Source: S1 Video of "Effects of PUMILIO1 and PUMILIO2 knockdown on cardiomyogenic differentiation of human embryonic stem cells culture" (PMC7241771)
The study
The authors use lentiviral short hairpin RNAs to lower two RNA-binding proteins, PUM1 and PUM2, in human embryonic stem cells (HES3 line with eGFP at the NKX2-5 locus), then look at pluripotency genes and at differentiation towards heart muscle in culture.

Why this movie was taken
It compares embryoid bodies (floating cell aggregates) at day 15 of the cardiac differentiation protocol. Left panel: shSc, scrambled control hairpin. Right panel: shPUM1-2, hairpins against both PUM1 and PUM2. The cells were transduced before differentiation was started. The view looks like transmitted light, with no fluorescent marker evident; the imaging mode is not stated. White arrows were added by the authors and are not explained in the text. The panel names and a caption are printed below the images. No clock or scale bar is visible, and frame interval and playback speed are not given.

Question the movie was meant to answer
What do embryoid bodies of each condition do at day 15, and do the two conditions differ in their behaviour?

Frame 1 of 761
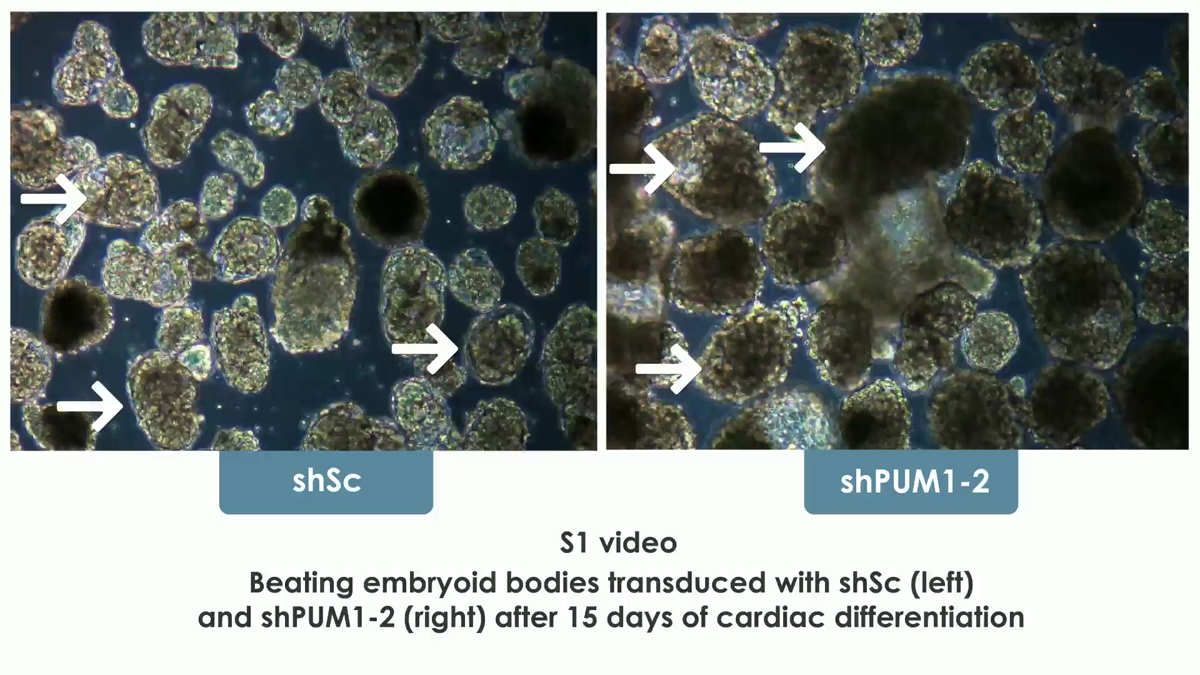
These embryoid bodies are floating aggregates of human embryonic stem cells that have been steered for 15 days through mesoderm and NKX2-5-positive progenitors towards heart muscle. In other work, cardiomyocytes in such aggregates are immature enough to depolarise spontaneously. Each action potential lets in calcium, sarcomeres shorten, and gap junctions spread the excitation so that a patch of tissue twitches as one. PUM1 and PUM2 normally bind motifs in the 3′ untranslated regions of target mRNAs and promote their repression and decay. The experiment therefore asks whether cells depleted of both before differentiation can still build contractile tissue.

Both conditions have kept cohesive, mostly rounded aggregates with well-defined edges. Several bodies are lobed or joined, probably by fusion, and some are opaque because thick, compact tissue blocks transmitted light; opacity alone does not show that a core is dead. In this field the shPUM1-2 bodies look generally larger and denser than the shSc controls, and one large body joins a dense lobe to paler, thinner tissue, suggesting mixed composition. One field cannot establish a size effect of knockdown.

The caption calls these bodies beating, and the arrows probably mark the contracting ones, but a single frame cannot show contraction. Rhythmic shortening in later frames would be the functional evidence for cardiomyocytes.

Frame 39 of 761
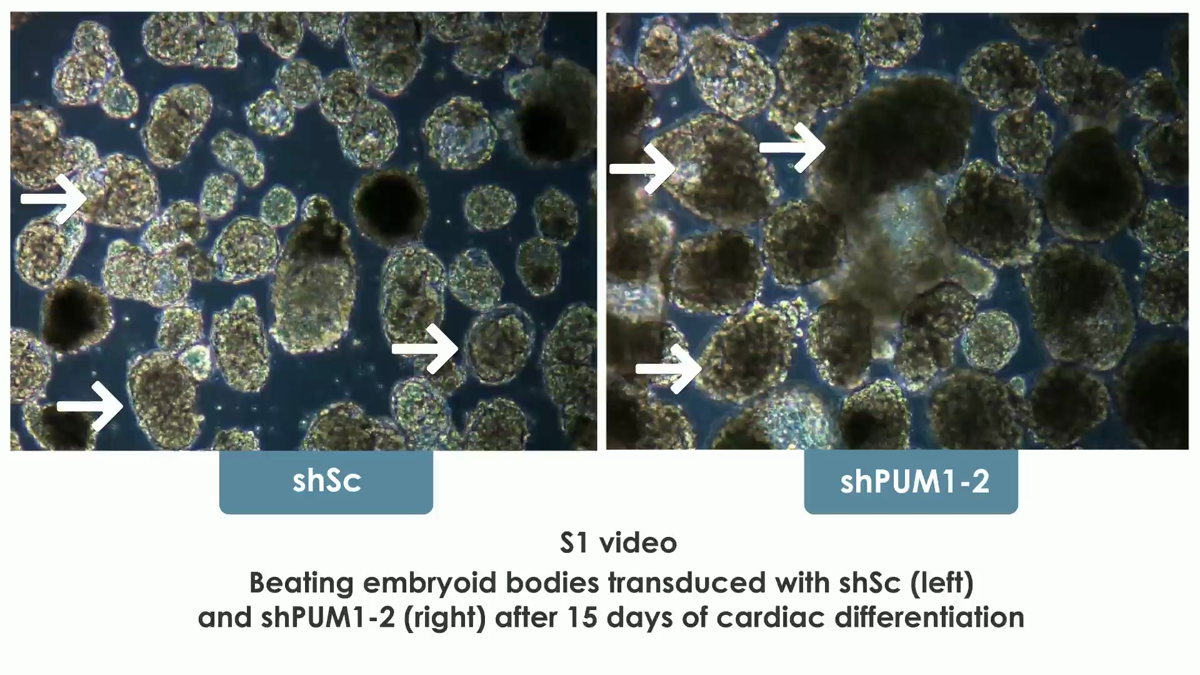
Embryoid bodies in both conditions beat during this stretch, each on its own schedule. The lower arrowed shSc body twitches between about frames 7 and 17: its shoulder is drawn toward the middle of the aggregate by about 2% of its length and then springs back. The upper arrowed body makes a shorter twitch at about frames 24 to 29, and the third a slower, weaker one. An unarrowed elongated neighbour then starts to shorten near frame 28, so the arrows do not mark every moving body.

In the shPUM1-2 culture, the dense lobe starts with its lower margin lying over the paler tissue and draws back within a few frames, probably the relaxation phase of a beat already under way. The arrowed body beside it begins its own contraction near frame 31 and is still held at frame 39.

A fast pull and elastic return confined to one aggregate, while neighbours stay put, is what electrically coupled cardiomyocytes with their own pacemaker would produce. Separate aggregates share no gap junctions, which would explain why they do not twitch together.

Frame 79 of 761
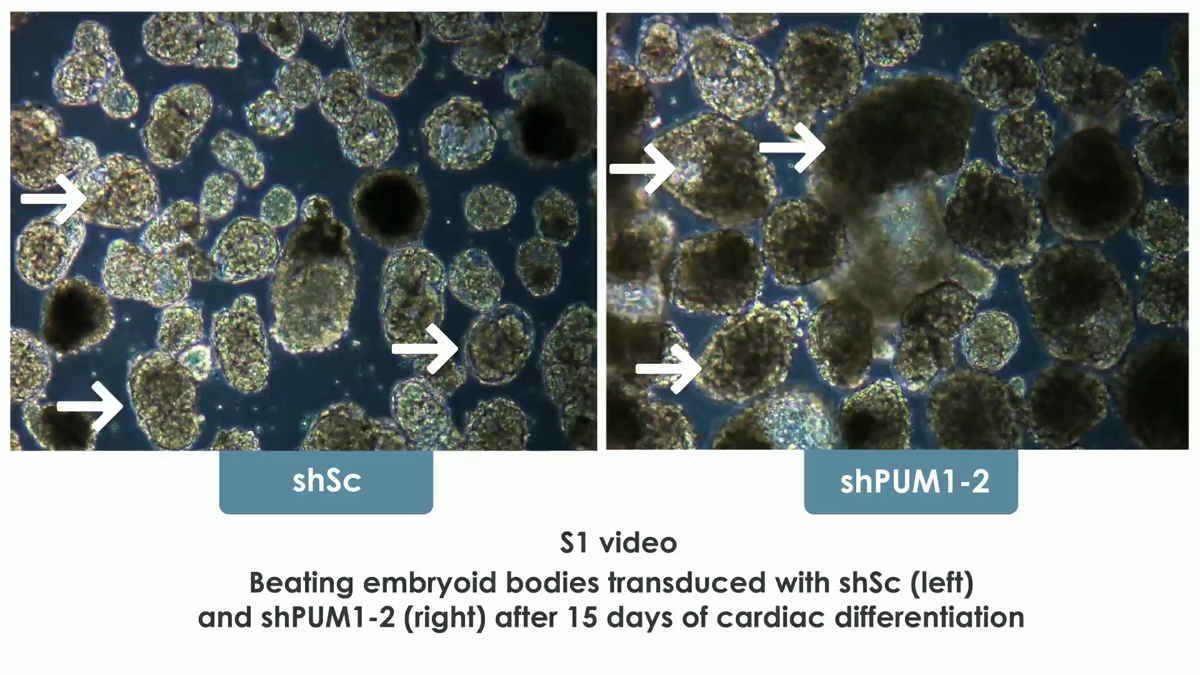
The arrowed bodies spend most of this interval relaxed, between beats. In the shPUM1-2 culture, the arrowed body next to the lobe releases its contraction by about frame 47, and the dense lobe with its pale tissue stays nearly still. All three arrowed shSc bodies rest throughout. This is diastole: calcium is presumably being cleared from the cytosol while pacemaker currents bring the membrane back to threshold.

Other aggregates fill the gap. An unarrowed shPUM1-2 body at the edge of the field contracts at about frames 50 to 59, and an unarrowed shSc body does so from about frame 70, each returning alone while its neighbours stay still. A large unarrowed shPUM1-2 body, which contracted near frame 29, is still creeping back to its resting shape. That slow tail may reflect sluggish relaxation of the muscle or viscous non-muscle tissue around it; the movie cannot tell which.

Contractile tissue is therefore present in both conditions, outside as well as inside the arrowed bodies.

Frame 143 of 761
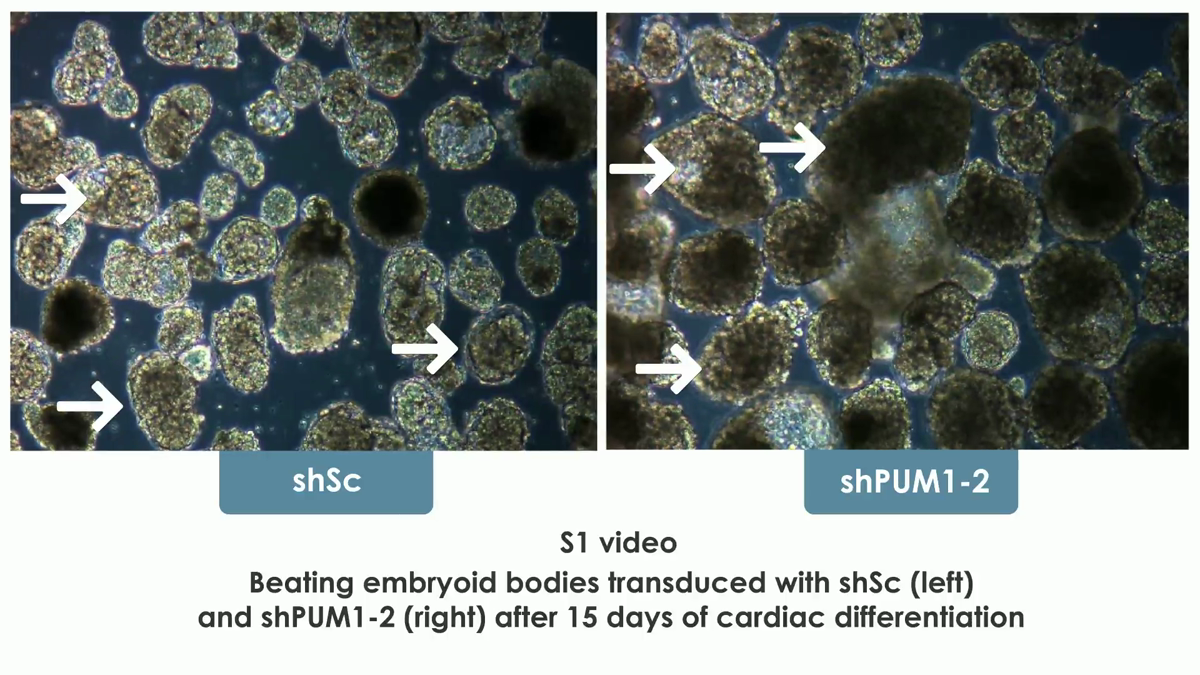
The arrowed shSc bodies beat again, which shows that their pacemaking is recurrent. The upper one twitches at about frames 112 to 116, some 88 frames after its last beat, and the lower one at about 120 to 129, some 112 frames after its own. Both return to their starting outline. The different periods fit independent pacemakers in aggregates that share no electrical contacts. Two unarrowed shSc bodies also twitch in this interval.

In the shPUM1-2 culture, the lower arrowed body makes a small movement at about frames 114 to 126, just after the unarrowed body touching its upper side begins to contract, so it is probably being tugged. From about frame 134 it moves more strongly in another direction and is still displaced at frame 143, probably by its own muscle. The dense lobe and pale tissue are at rest, and the bodies keep their contacts: each deformation is elastic and leaves no lasting remodelling.

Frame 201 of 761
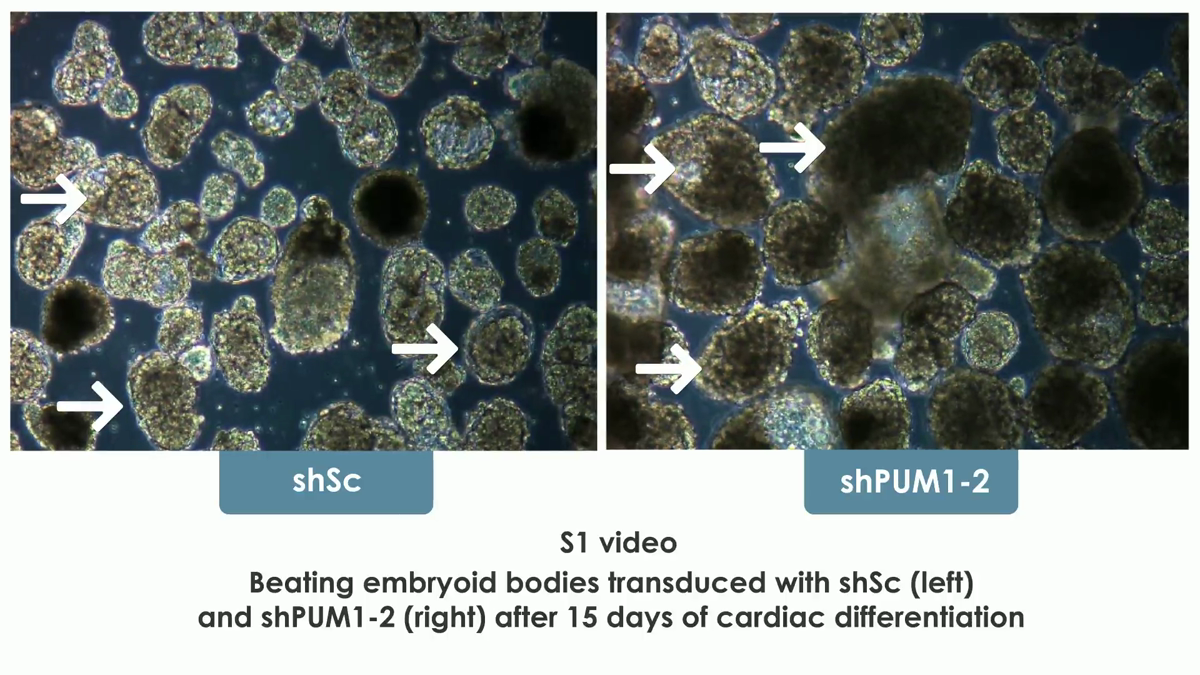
The shPUM1-2 body with the dense lobe contracts at about frames 166 to 180. Its lower flank swings down over the pale tissue by roughly 3% of the lobe's width within a couple of frames, holds, and then recoils to the starting outline, with the touching neighbour slightly displaced. Movement is largest along the lobe's margin and weak in the middle of the pale tissue, so cardiomyocytes in or beside the lobe are the likelier source and the sheet is mostly passive. It had lain still since its return in the first frames, so its cycle lasts at least about 160 frames.

The upper arrowed shSc body beats a third time at about frames 192 to 197, some 80 frames after the second. The third arrowed shSc body starts a slower contraction beside it in time, as does the arrowed shPUM1-2 body next to the lobe; both are still contracted at frame 201. The lower arrowed shPUM1-2 body has relaxed.

One unarrowed round shSc body begins to slide and turn steadily from about frame 171. Movement in one direction without recoil is passive rolling, unlike a beat.

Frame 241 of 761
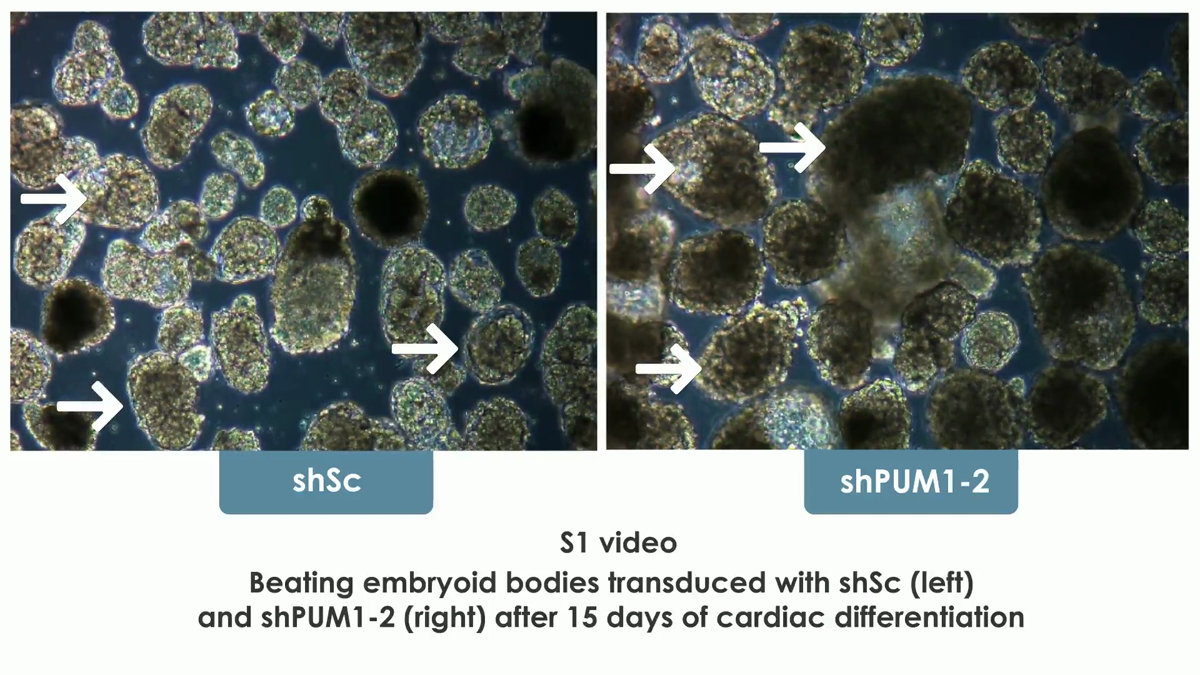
Beating continues out of step in both cultures. The lower arrowed shSc body twitches at about frames 230 to 239, again some 110 frames after its previous beat, so its pacemaker is fairly regular over the three beats seen. The third arrowed shSc body has relaxed, and two unarrowed shSc bodies twitch as well. The two-part body with the dense cap stays still while its neighbours move, so it holds either no muscle or muscle too weak to deform it.

In the shPUM1-2 culture, the arrowed body next to the lobe relaxes by about frame 213, some 20 frames after it began to shorten, a longer twitch than those of the upper and lower arrowed shSc bodies. The free flap of the pale tissue also shifts between about frames 204 and 222. It moves in time with a larger contraction of the unarrowed aggregate tucked beneath it, so the flap is probably being pushed or pulled by that neighbour. The lobe itself rests.

The round shSc body keeps rolling slowly in one direction.

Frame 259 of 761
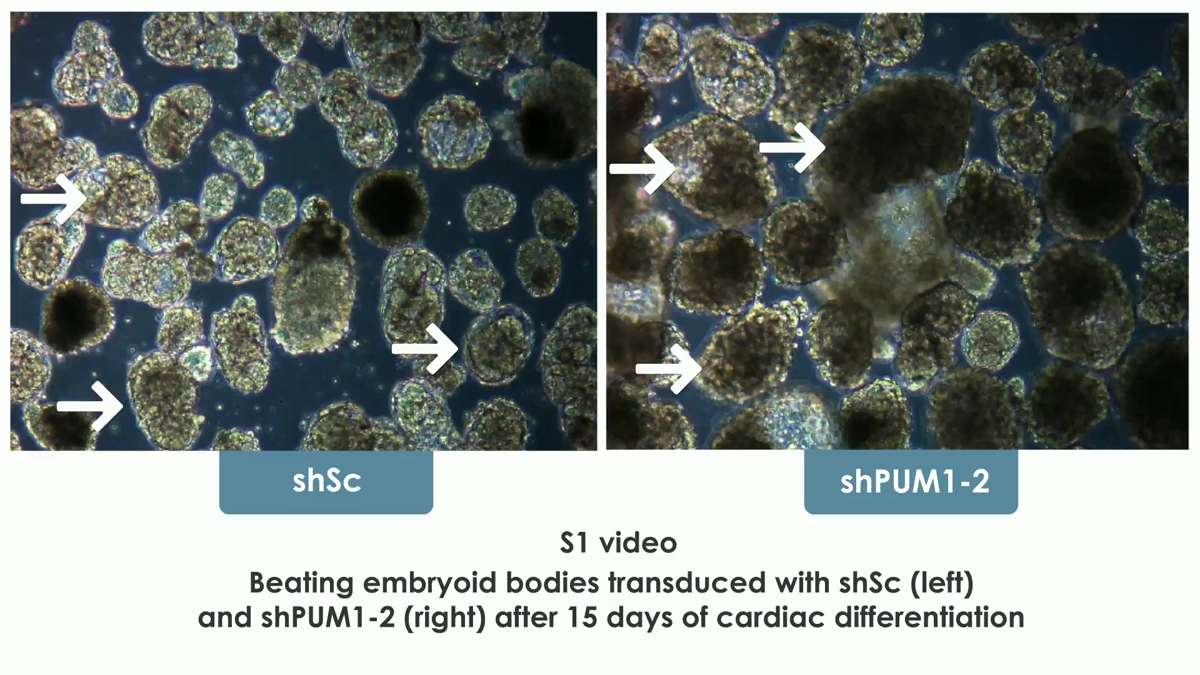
The arrowed bodies of both cultures are relaxed over this short stretch. The three arrowed shSc bodies have returned to their resting outlines, and the arrowed shPUM1-2 bodies, including the lobe with its pale tissue, hold still. Given the beats already seen, this is the resting phase of several unsynchronised cycles and not a loss of pacemaking.

An unarrowed shSc body above the opaque sphere finishes a twitch by about frame 249. A large unarrowed shPUM1-2 body is still releasing the contraction that began near frame 230, again much more slowly than the shSc twitches. The two-part shSc body shifts slightly, but opaque and unarrowed neighbours shift with it, so that is movement of the field and not muscle. The round shSc body goes on rolling and by frame 259 has travelled about 8% of its diameter since it started.

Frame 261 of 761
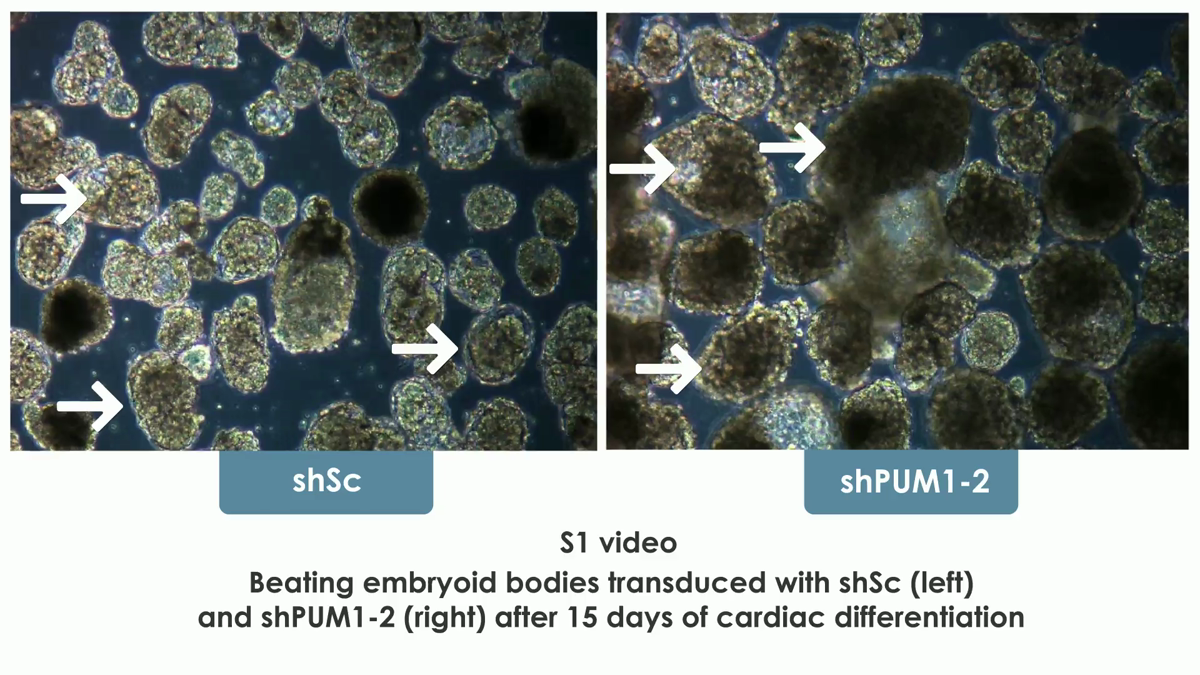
The cultures do not pass continuously from one frame to the next here: the recording restarts. Between frames 259 and 261 every aggregate in both panels jumps at once, and the scene returns closely to that at frame 1. The round shSc body that had been rolling for nearly 90 frames is back at its starting place, which no tissue movement could do in one step in both cultures together.

The change in the shPUM1-2 body with the dense lobe belongs to the same cut. Its margin again lies low over the pale tissue, as at the start of the movie, when it was probably finishing a contraction. It is not a new beat beginning. The beats from here on may therefore be the same beats seen again, and intervals should not be counted across this join.

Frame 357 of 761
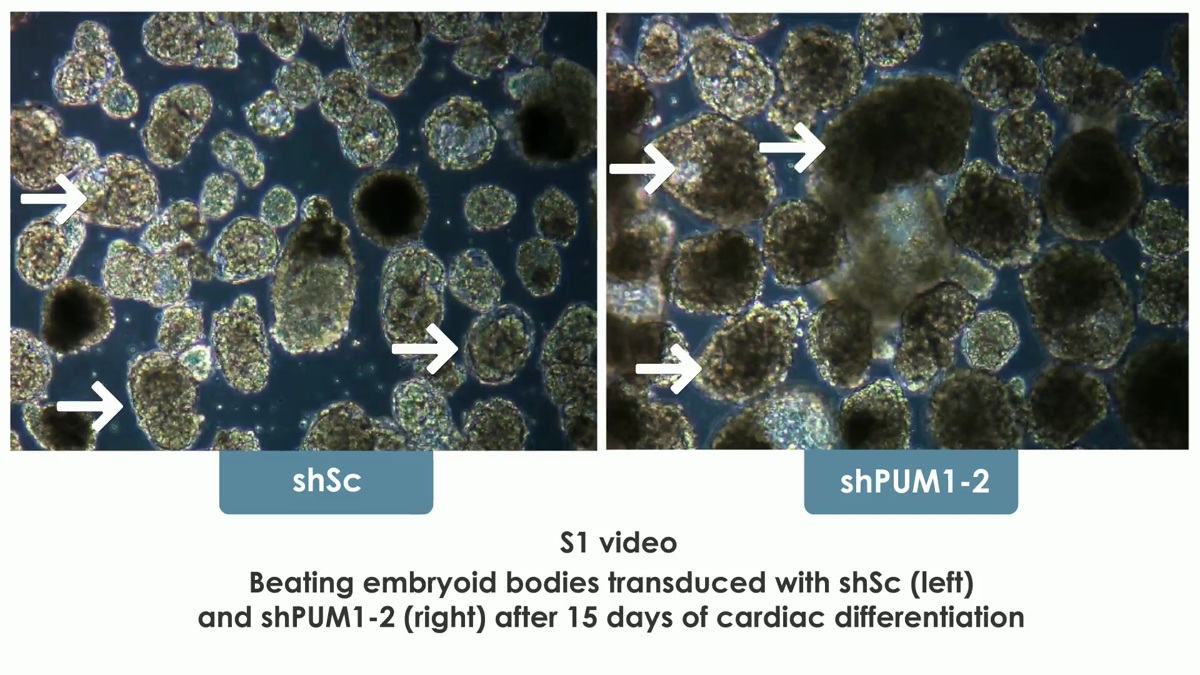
Both cultures go through the opening sequence of beats again, in the same order and with the same spacing as after frame 1. The lobe of the shPUM1-2 body draws back from the pale tissue within the first few frames. The arrowed body beside it contracts at about frames 289 to 305 and relaxes, and the free flap shifts together with the aggregate beneath it at about 271 to 289.

In the shSc culture, the lower arrowed body twitches at about frames 267 to 276, the third arrowed body more slowly around the same time, and the upper one at about 284 to 289. Unarrowed bodies in both panels also repeat their contractions.

This replay makes it unlikely that the small deformations are random flicker, but it is the same stretch of life and adds no new beats to the count. The lobe stays relaxed for the rest of the interval.

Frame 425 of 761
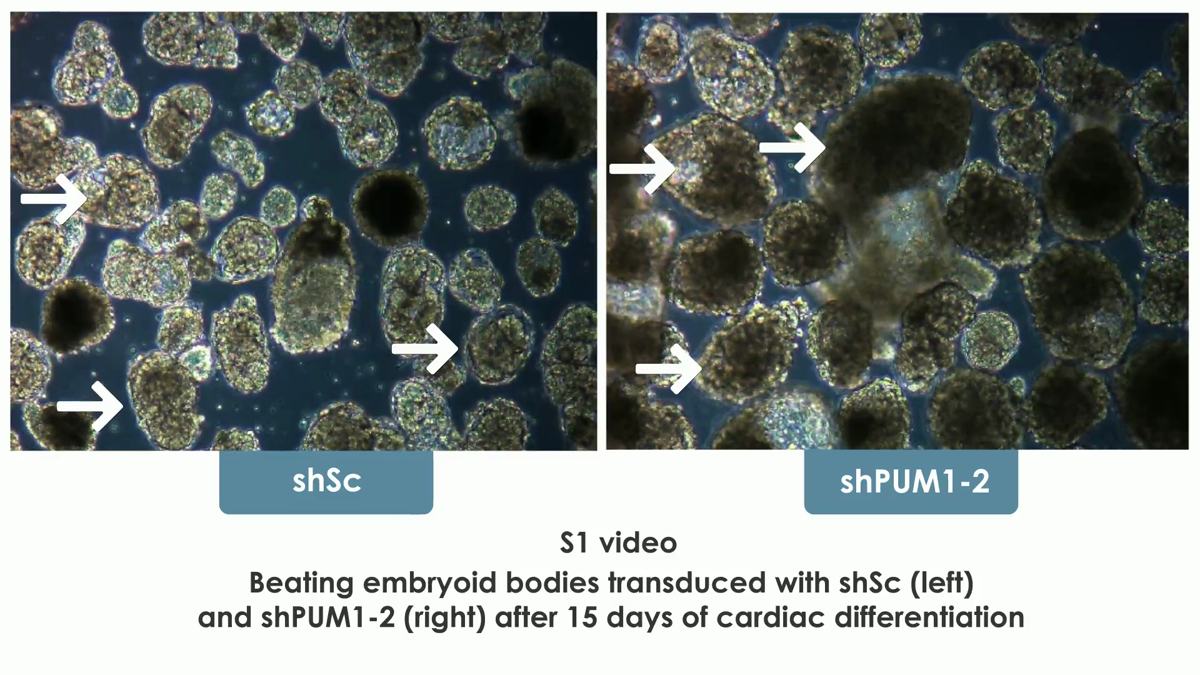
The arrowed shSc bodies contract in turn again: the upper one at about frames 372 to 376 and the lower one at about 379 to 388, each springing back to its resting outline. They begin about 7 frames apart here, but their other beats are not paired, so this near-coincidence does not mean coupling.

In the shPUM1-2 culture, the lower arrowed body is first displaced slightly at about frames 372 to 385 while the unarrowed body touching it contracts. It then makes its own, larger movement at about 394 to 410. Physical contact can thus pass a tug between bodies that probably have separate pacemakers.

The body with the dense lobe enters contraction at frame 425: its lower flank has just begun to swing over the pale tissue. Because the recording is repeating, this is the same beat seen from frame 166, caught at its onset and not yet released.

